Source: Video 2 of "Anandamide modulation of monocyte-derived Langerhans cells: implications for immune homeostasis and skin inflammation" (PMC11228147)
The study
The authors differentiate human blood monocytes for 5 days (GM-CSF, TNFα, TGF-β, and IL-4 for 48 h) into Langerhans-like cells (moLCs) and test what the endocannabinoid anandamide does to their markers, cytokines, calcium, gene expression and ability to activate T cells.

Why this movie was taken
It is one of four calcium recordings. Live moLCs in an Ibidi channel slide are loaded with Fluo-4, a calcium indicator (greyscale, brighter when intracellular calcium rises), and filmed on an Olympus IX-81 microscope. The file has no caption or label; from the file order, matched to the figure panels, the treatment is probably 10 µM anandamide alone (the others: vehicle, TLR agonists p(I:C) + CL075, or all three compounds), but this is not certain. Single panel with black side bars. The methods state one image per second for 5 min, with compound added at around 1 min; no clock or scale bar is visible, and playback may not match real time.

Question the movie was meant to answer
Does intracellular calcium change in moLCs after the compound is added, and if so, when and in which cells?

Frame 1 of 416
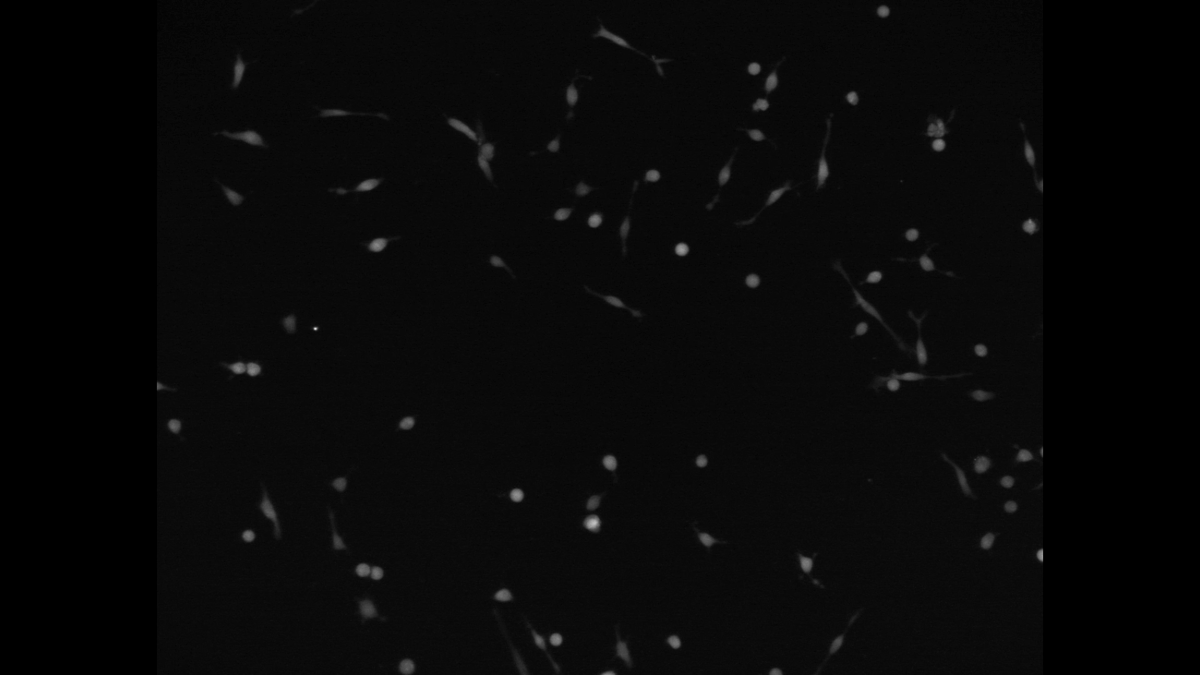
These monocyte-derived Langerhans-like cells are probably at rest, holding cytosolic calcium low before any compound arrives: nearly all carry a dim, even Fluo-4 signal. Langerhans cells are the antigen-presenting sentinels of the epidermis, and these blood-derived stand-ins have been pushed toward that fate mainly by TGF-β. The population is mixed in shape. Some cells are spindle-like or bipolar, with long, occasionally forked processes that suggest adhesion and dendrite formation, while others are compact and round, perhaps less firmly attached or less spread.

Resting immune cells generally keep cytosolic calcium near 100 nM by pumping it out of the cell and into the ER. A stimulus can raise it through IP3-driven store release followed by store-operated entry, or through plasma-membrane channels. Anandamide, the probable compound here, could act through CB1/CB2 receptors, TRPV1 or other targets; the movie can show whether and when calcium rises, but not which route is used.

Round cells look somewhat brighter than thin processes, but Fluo-4 is not ratiometric, so cell thickness and dye loading could explain this. A few brighter cells, including one in a small cluster, may have higher calcium or be damaged. Each cell's own later change is therefore the meaningful measure.

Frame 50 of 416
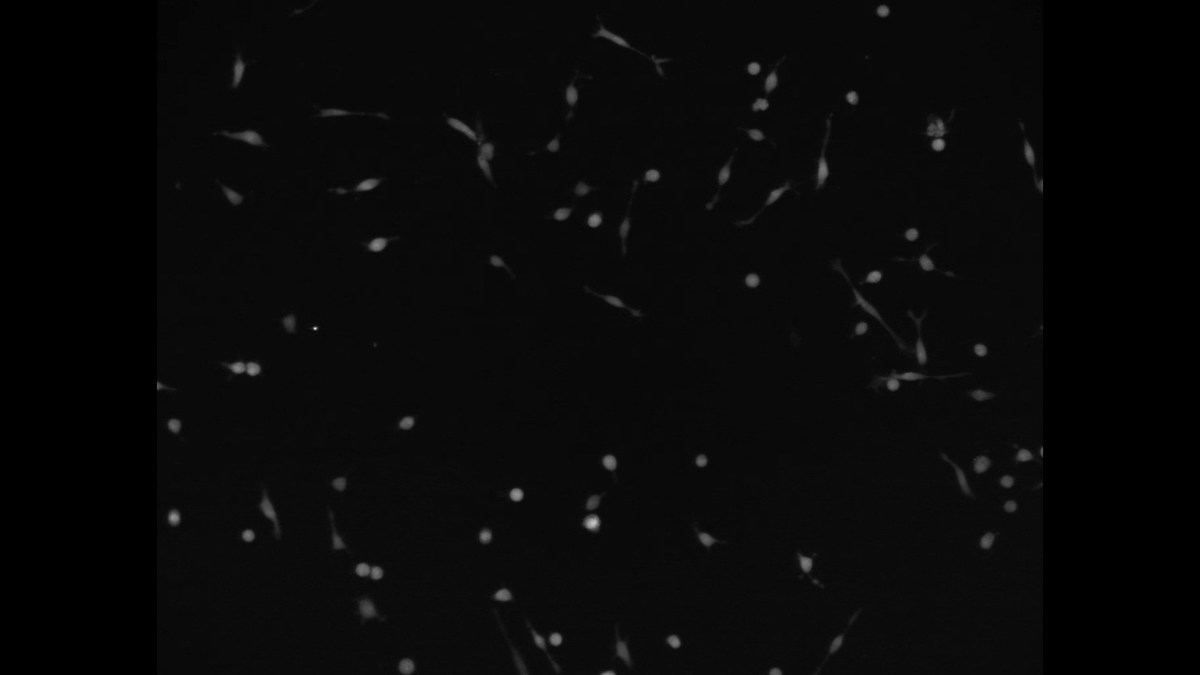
The cells keep their calcium at rest throughout this interval: those that stay in place, round or spindle-shaped, hold nearly the same Fluo-4 signal, with no shared rise or spreading wave.

What changes is which cells are present. Between frames 38 and 42, a bright round cell near the centre and two by the right margin vanish together. Faint streaks cross the field at frame 42, and from frame 44 two new round cells enter from the bottom edge at lower left and are still being carried along, more slowly, at frame 50. Losses, arrivals and streaks together point to fluid moving through the channel, probably the compound being added, rather than calcium falling or cells bursting and losing dye. The elongated cells stay put, as expected if they are gripping the substrate. Most round cells also resist the flow, so only some are loosely held.

If this is the addition, no calcium response is visible yet; the compound may still be mixing or signalling may lag.

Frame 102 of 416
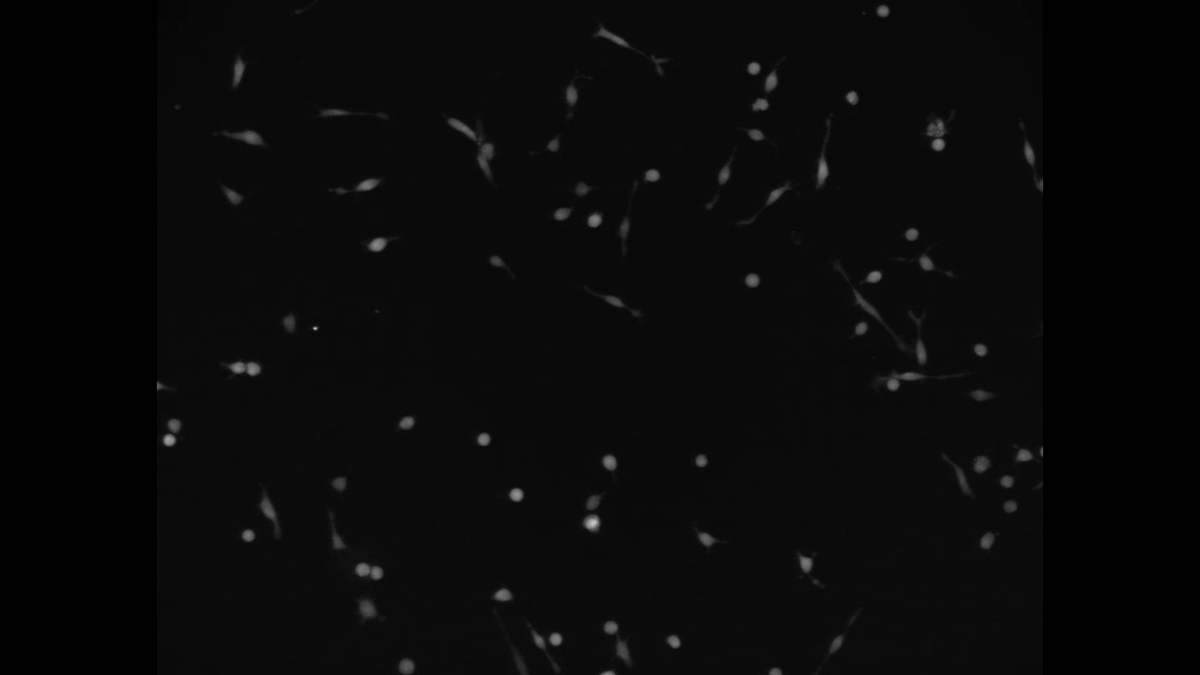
The adherent cells still hold calcium at baseline: spindle-shaped and stationary round cells keep their own Fluo-4 levels from frame 50 to 102, with no shared rise and no sustained flash in individual cells.

The only cells that move are loose round ones. The two that entered at lower left travel the same way, quickly at first and then slowing. One nearly stops against another round cell by about frame 76 and then slips slowly sideways around it, while the other is still creeping. A third enters from the bottom edge and drifts the same way. Shared direction, loss of speed and several cell diameters covered within tens of frames fit fading flow better than crawling or chemotaxis. They show no clear brightening, so being carried did not evidently trigger calcium entry.

If compound arrived with the flow near frame 42, a prompt, population-wide response now looks less likely, but delivery time remains uncertain and a delayed response is still possible.

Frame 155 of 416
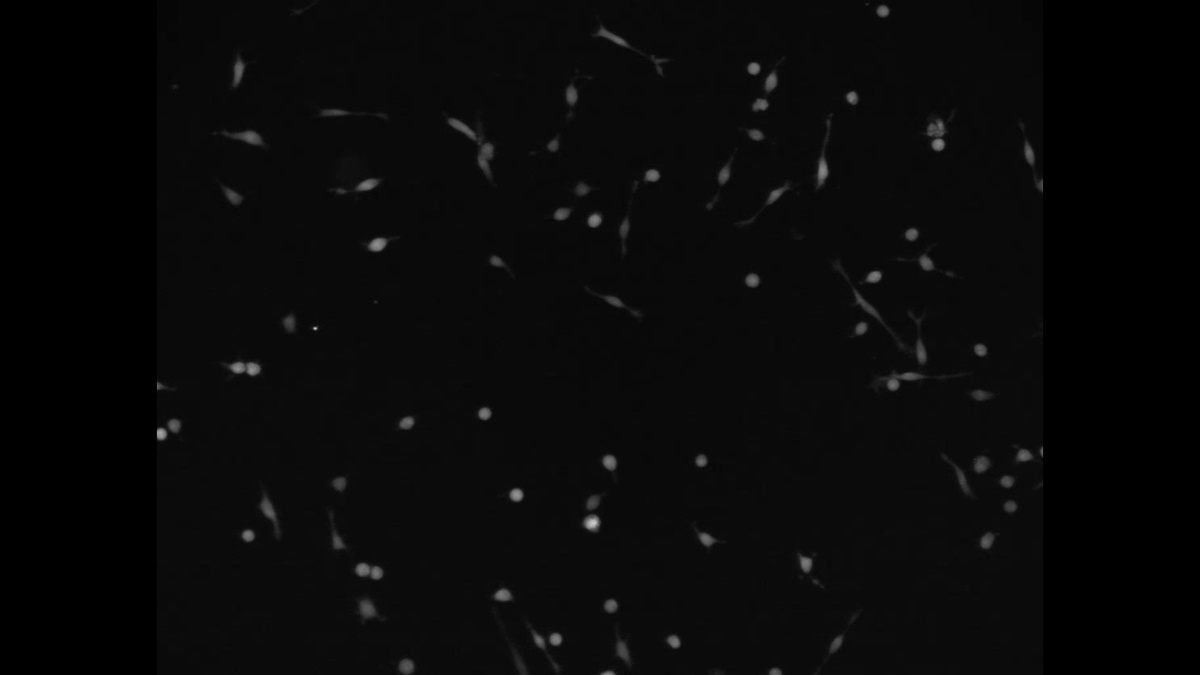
Nearly all moLCs still hold calcium at baseline between frames 102 and 155, but one spindle-shaped cell in the upper right seems to be leaving it. From about frame 130, Fluo-4 along its thin process creeps up to roughly 1.4 times its starting level by frame 155, while its body is up by only about a fifth and the typical cell by less than a tenth. The process is dim, so this is a small signal, but it is steady and the cell does not move. No shared rise appears, although small or brief transients elsewhere could be missed.

Residual flow still carries loose material in the direction seen earlier. A faint, blurred object, probably a cell floating above the focal plane, passes the left-hand cells more than ten times faster than the loose round cell creeping below centre, and both slow together. This fits channel flow, which is slowest at the floor, and argues against migration. Another loose cell drifts the same way near the bottom, and a round cell at the left margin edges around its neighbour.

If compound entered near frame 42, continued flow should have helped distribute it, making a delayed, strong population-wide response less likely, though this does not exclude anandamide signalling independent of calcium.

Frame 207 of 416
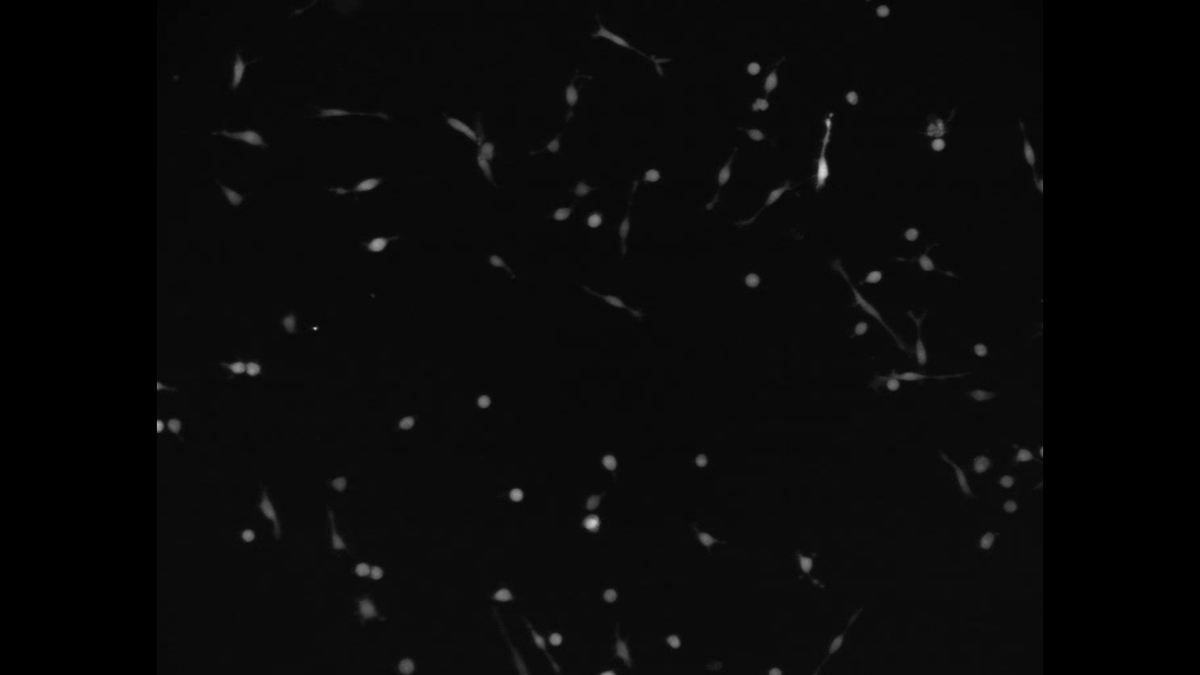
The spindle-shaped moLC in the upper right now raises its cytosolic calcium strongly, and the rise runs from the tip of its process toward its body. After the slow creep seen earlier, Fluo-4 steepens: the tip doubles its starting signal by about frame 177, the middle and base of the process by 181 to 183, and the body only by 207. The process reaches about six times its starting level near frame 200; the body is at its brightest so far at frame 207 and still climbing. Body and process brighten without the cell moving, so a change of position does not explain it.

A build-up over tens of frames suggests sustained calcium entry, perhaps store-operated or through membrane channels, rather than a brief store release. The process may lead because its high membrane-to-volume ratio makes entry register sooner, or because entry begins at the tip.

Adjacent cells stay near baseline, so the signal does not spread. Across the right side, the upper process of a long spindle cell is creeping up by about a third, with its body unchanged beyond the slight drift of its neighbours. The long lag after the flow near frame 42 leaves three readings open: a rare delayed response, spontaneous activity, or early membrane damage. Loose round cells are still creeping slowly with the residual flow.

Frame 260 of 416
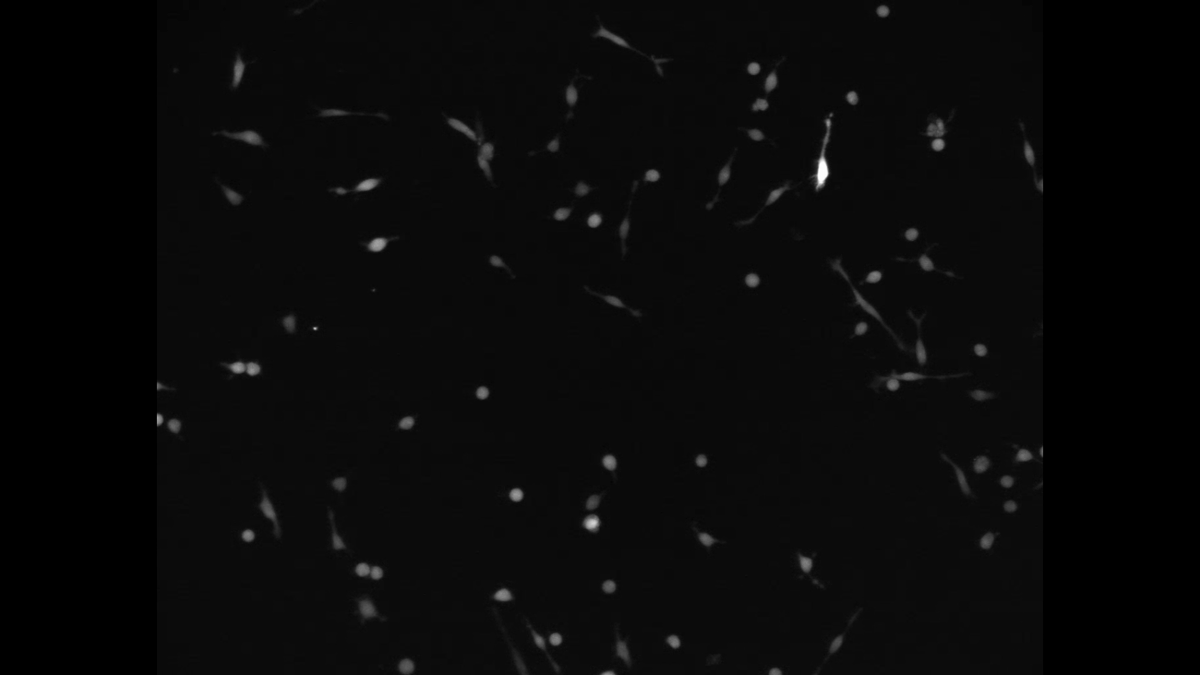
The spindle-shaped moLC in the upper right keeps its calcium high, but its process and body now differ. The body brightens until about frame 238 and then sits at the display limit, so a plateau there cannot be told from a continuing rise. The process stays below that limit and slips from about six times its starting Fluo-4 level near frame 200 to about five times by 260, so calcium there has already passed its peak. Fine spikes stand out around the body, probably existing filopodia or retraction fibres revealed by the brighter dye; the wider-looking body could be glare rather than swelling.

Such a long elevation makes a brief spontaneous transient or a single store release unlikely, and suggests entry keeping up with the pumps that clear calcium. The cell still holds its dye, arguing against gross rupture, but a small membrane leak or early calcium overload remains possible.

This is no longer one cell's event. The upper process of the long spindle cell at right doubles its signal by about frame 237 while its body is up by only about a quarter at frame 260. In the bipolar cell at upper left, the swelling on its process is up about 1.8-fold by frame 260, ahead of its body at about 1.4-fold. Thin parts again lead. Most other cells stay near baseline, and two loose round cells still creep with the residual flow.

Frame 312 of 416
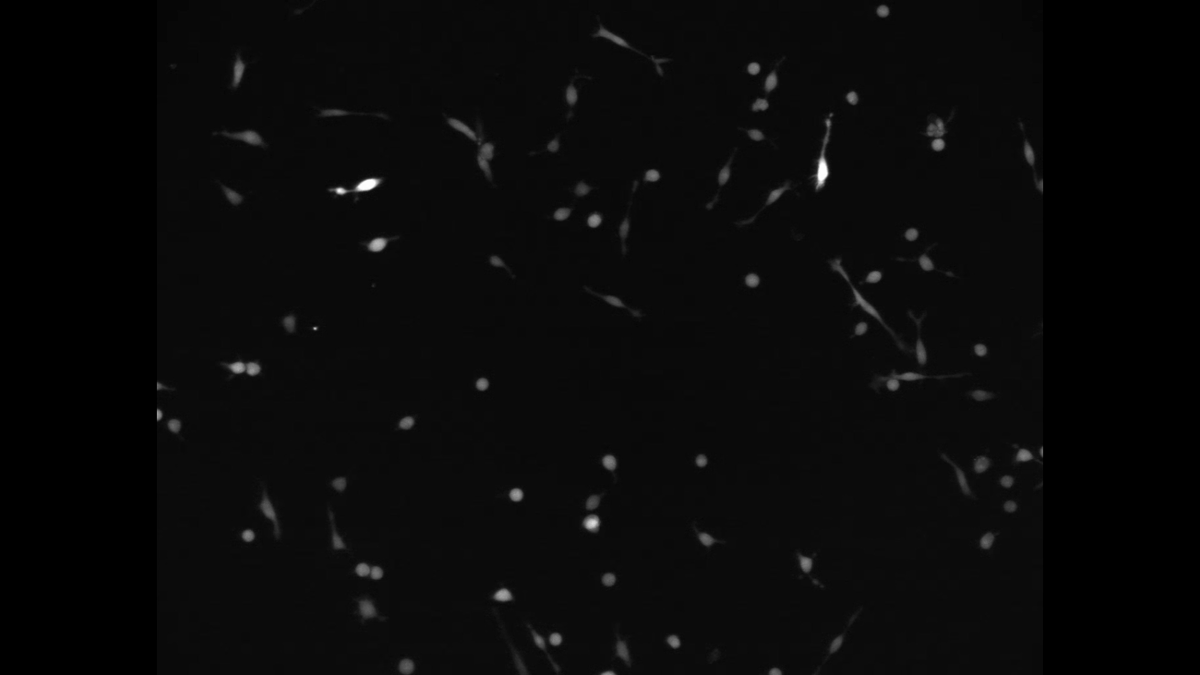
The bipolar moLC in the upper left now raises its cytosolic calcium strongly. Its slow climb steepens from around frame 277, and both parts near the display limit by 303 to 314. The swelling on its process doubles its starting signal by about frame 269 and the body by 288, so the process leads here too, but only modestly; the steep phases nearly coincide, and clipping of the body limits the comparison.

Like the first responder, this cell builds over tens of frames without falling back, which again suggests sustained entry outpacing clearance. Its steep rise comes roughly 100 frames later and far across the field, with quiet cells between, so a travelling wave is unlikely; each cell probably crosses its own threshold.

The long spindle cell at right is a clear responder as well. Fluo-4 in its upper process peaks at about 3.6 times its starting level near frame 301, its body is up about 1.8-fold by 312, and its opposite end has barely moved, so the rise is passing along the cell. The first responder's process continues to ease while its body stays near the display limit. The compact cell just below the second responder, a domed cell near the bottom and one of a touching pair at left are each up by roughly half. A delayed compound effect in some cells is now more plausible, but spontaneous activity or gradual membrane damage would also be unsynchronised. Most cells remain near baseline.

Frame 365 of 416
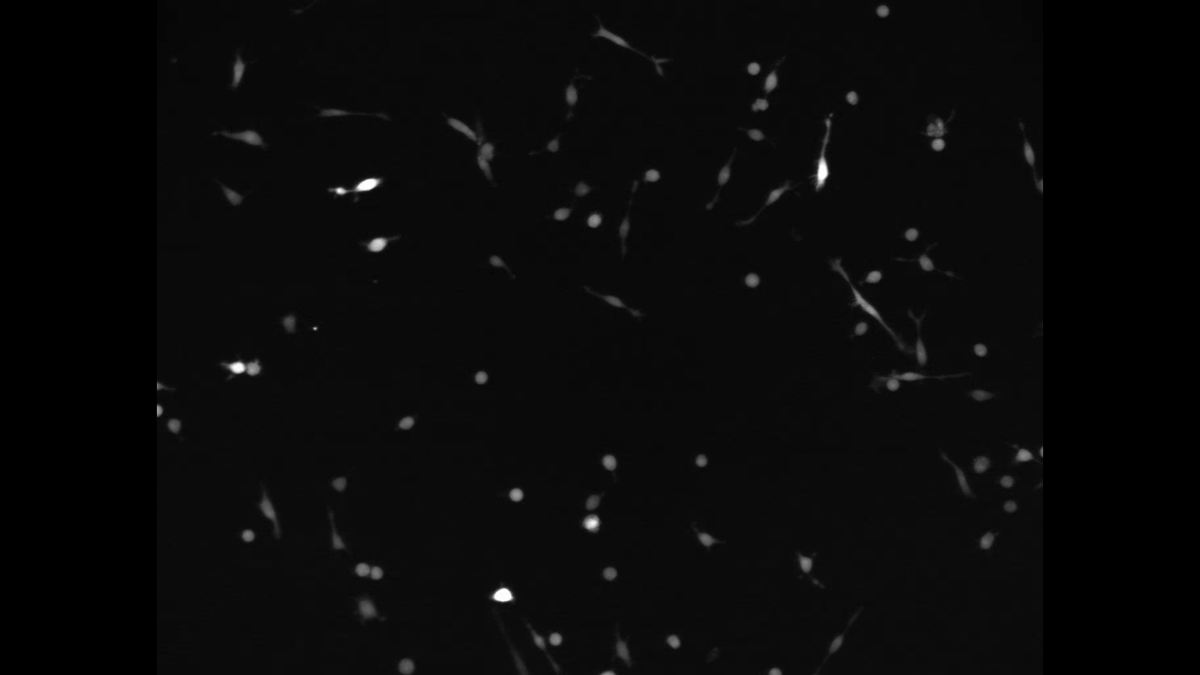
Two more moLCs raise their cytosolic calcium strongly. The compact, domed cell near the bottom, already creeping up, doubles its starting Fluo-4 signal by about frame 329 and approaches the display limit by 337 to 347, then stays high. The left-hand cell of a touching pair at left climbs from about frame 327 and steepens after 355, reaching the display limit near 363. Its partner is up by only about a fifth despite the contact, little more than the slow drift of the whole population, so there is no sign of calcium passing between them on this timescale.

Compact cells can therefore respond too. In the long spindle cell at right, the body reaches its highest level, about 2.4-fold, near frame 364, while its upper process is already falling and its lower end is now rising: elevation has moved from one end of the cell toward the other. The compact cell just below the second responder has climbed steadily to about 1.8-fold.

The second responder remains high, while the first eases, its process now at little more than half its peak. Quiet cells do not fade over the same time, so bleaching is an unlikely cause; partial clearance, reduced entry or dye loss from that cell fit better.

Scattered rises now come closer together, as might happen if a slow stress or signal pushes individual cells past different thresholds. Delayed anandamide action fits, but so does cumulative light or dye stress; cells filmed the same way without the compound are the test. Most cells remain near baseline.

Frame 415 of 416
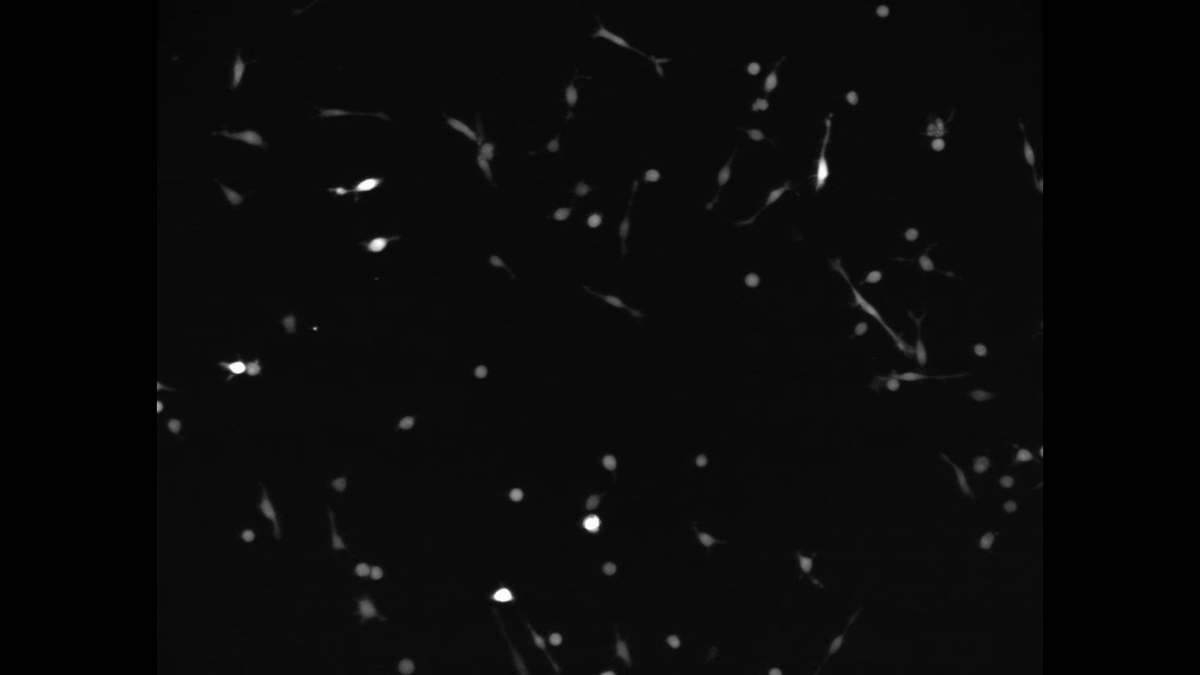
A round moLC below centre joins the strong responders: the brightest cell at the start, with an uneven interior, it stays near its own baseline until about frame 360, then climbs, and most of its body is at the display limit by frame 415, so cytosolic calcium is probably still rising. Its close neighbour stays dim, as does the partner of the left-hand pair cell, which itself holds at the limit from about frame 373. The compact cell below the second responder also passes twice its starting signal and touches the limit near 408. In the long spindle cell at right, the lower end jumps to nearly four times its starting level while the upper process falls, and the cell that end reaches stays at baseline. Contact still does not pass the signal on.

No strong responder returns to baseline before the recording ends, including the first, over 200 frames after its steep rise, though its process has fallen to about half its peak. Entry therefore seems to keep nearly matching clearance, while saturation hides the true amplitudes. Retained dye argues against gross rupture, but not against calcium overload.

About seven of roughly 75 cells end near or above twice their starting level, late and out of step; the typical cell has drifted up only about 15%. The movie thus shows no prompt population-wide response. The study's probable vehicle recording, identified only by file order, shows the same small drift but no comparable late, strong rises, so delayed anandamide action in a sensitive minority is the better-supported reading, though one recording of each cannot exclude variation between slides.

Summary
Langerhans-like cells normally keep cytosolic calcium low by pumping it out or into the ER; a rise in Fluo-4 signal means that release or entry is outpacing clearance. Here most of the roughly 75 cells stayed near baseline throughout, drifting up only about 15%. Between frames 38 and 42, flow removed some weakly held round cells and then brought in others, probably marking compound addition, without prompting a calcium response.

Single cells then left rest. The process of an upper-right spindle cell crept up from about frame 130 and rose steeply from about 175, its body following. A long spindle cell at right rose from its upper process (doubled by 237) through its body to its lower end. An upper-left bipolar cell climbed steeply from 277, a domed cell near the bottom from about 320, and one of a touching pair at left from about 327, steepening after 355. A compact cell below the bipolar one rose steadily to about twofold, and a round cell below centre, bright from the start, climbed after about 360. Responders stayed raised to frame 415, suggesting sustained entry, although the first responder's process fell to half its peak. Frame numbers are safer than seconds: the file holds only about 195 distinct images, each shown about twice, which does not match 5 min at one image per second.

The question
The movie answers partly. Calcium does rise in some moLCs, but only in about seven, late and out of step. Frames 1 and 102 show matching baselines before and after the probable addition; 207 shows the first strong responder, 312 the second, and 415 the full set, including spindle-shaped and compact cells. There is no prompt, population-wide response.

The companion recordings make a compound effect more likely. They show signs of flow at about the same image and have similar numbers of distinct images where these could be counted. In the recording that is probably vehicle, none of about 130 measured cell regions ended above 1.5 times its starting signal; in the one that is probably TLR agonists alone, only one of about 137 did. In the one that is probably all three compounds, about a fifth did, again late and sustained. The two recordings expected to contain anandamide are thus the two with late responders. The treatments are inferred from file order, each is a single recording, and slides may differ in dye loading or cell health, so this is not proof. In rat vagal neurons, anandamide opens TRPV1 and gives transient calcium influx [PMC5478686]; the slow, lasting rises here look different. Display saturation hides true amplitudes.

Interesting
1. Responders stay raised instead of oscillating, and onsets gather late. A slow signal or gradual stress may push cells past individual thresholds. The persistence is clear; the clustering rests on few cells. Light and dye stress alone fit less well, because the probable vehicle recording lacks such rises, but anandamide could still make cells more sensitive to them. Repeated vehicle recordings, lower light dose, removal of external calcium and a viability dye would separate signalling from membrane damage.

2. In the left-hand pair, one cell brightens strongly while its touching partner stays near baseline; the round responder below centre has a dim neighbour, and the lower end of the long spindle cell lights up beside a quiet cell. Calcium is not visibly shared, so functional gap-junction coupling may be weak or absent. Confidence is moderate, as apparent contact may not be a junction. Dye transfer or uncaging calcium in one cell would test this.

3. Calcium rises first in a process and later in the body in three elongated responders: the first cell's tip doubled about 30 frames before its body, the long spindle cell's upper process about 80 frames before, and the bipolar cell's swelling about 20. Entry may begin in processes, or their thinness may reveal it sooner. The lead is clear in the first two and modest in the third. Faster, unsaturated ratiometric imaging with local channel block or stimulation could separate these.

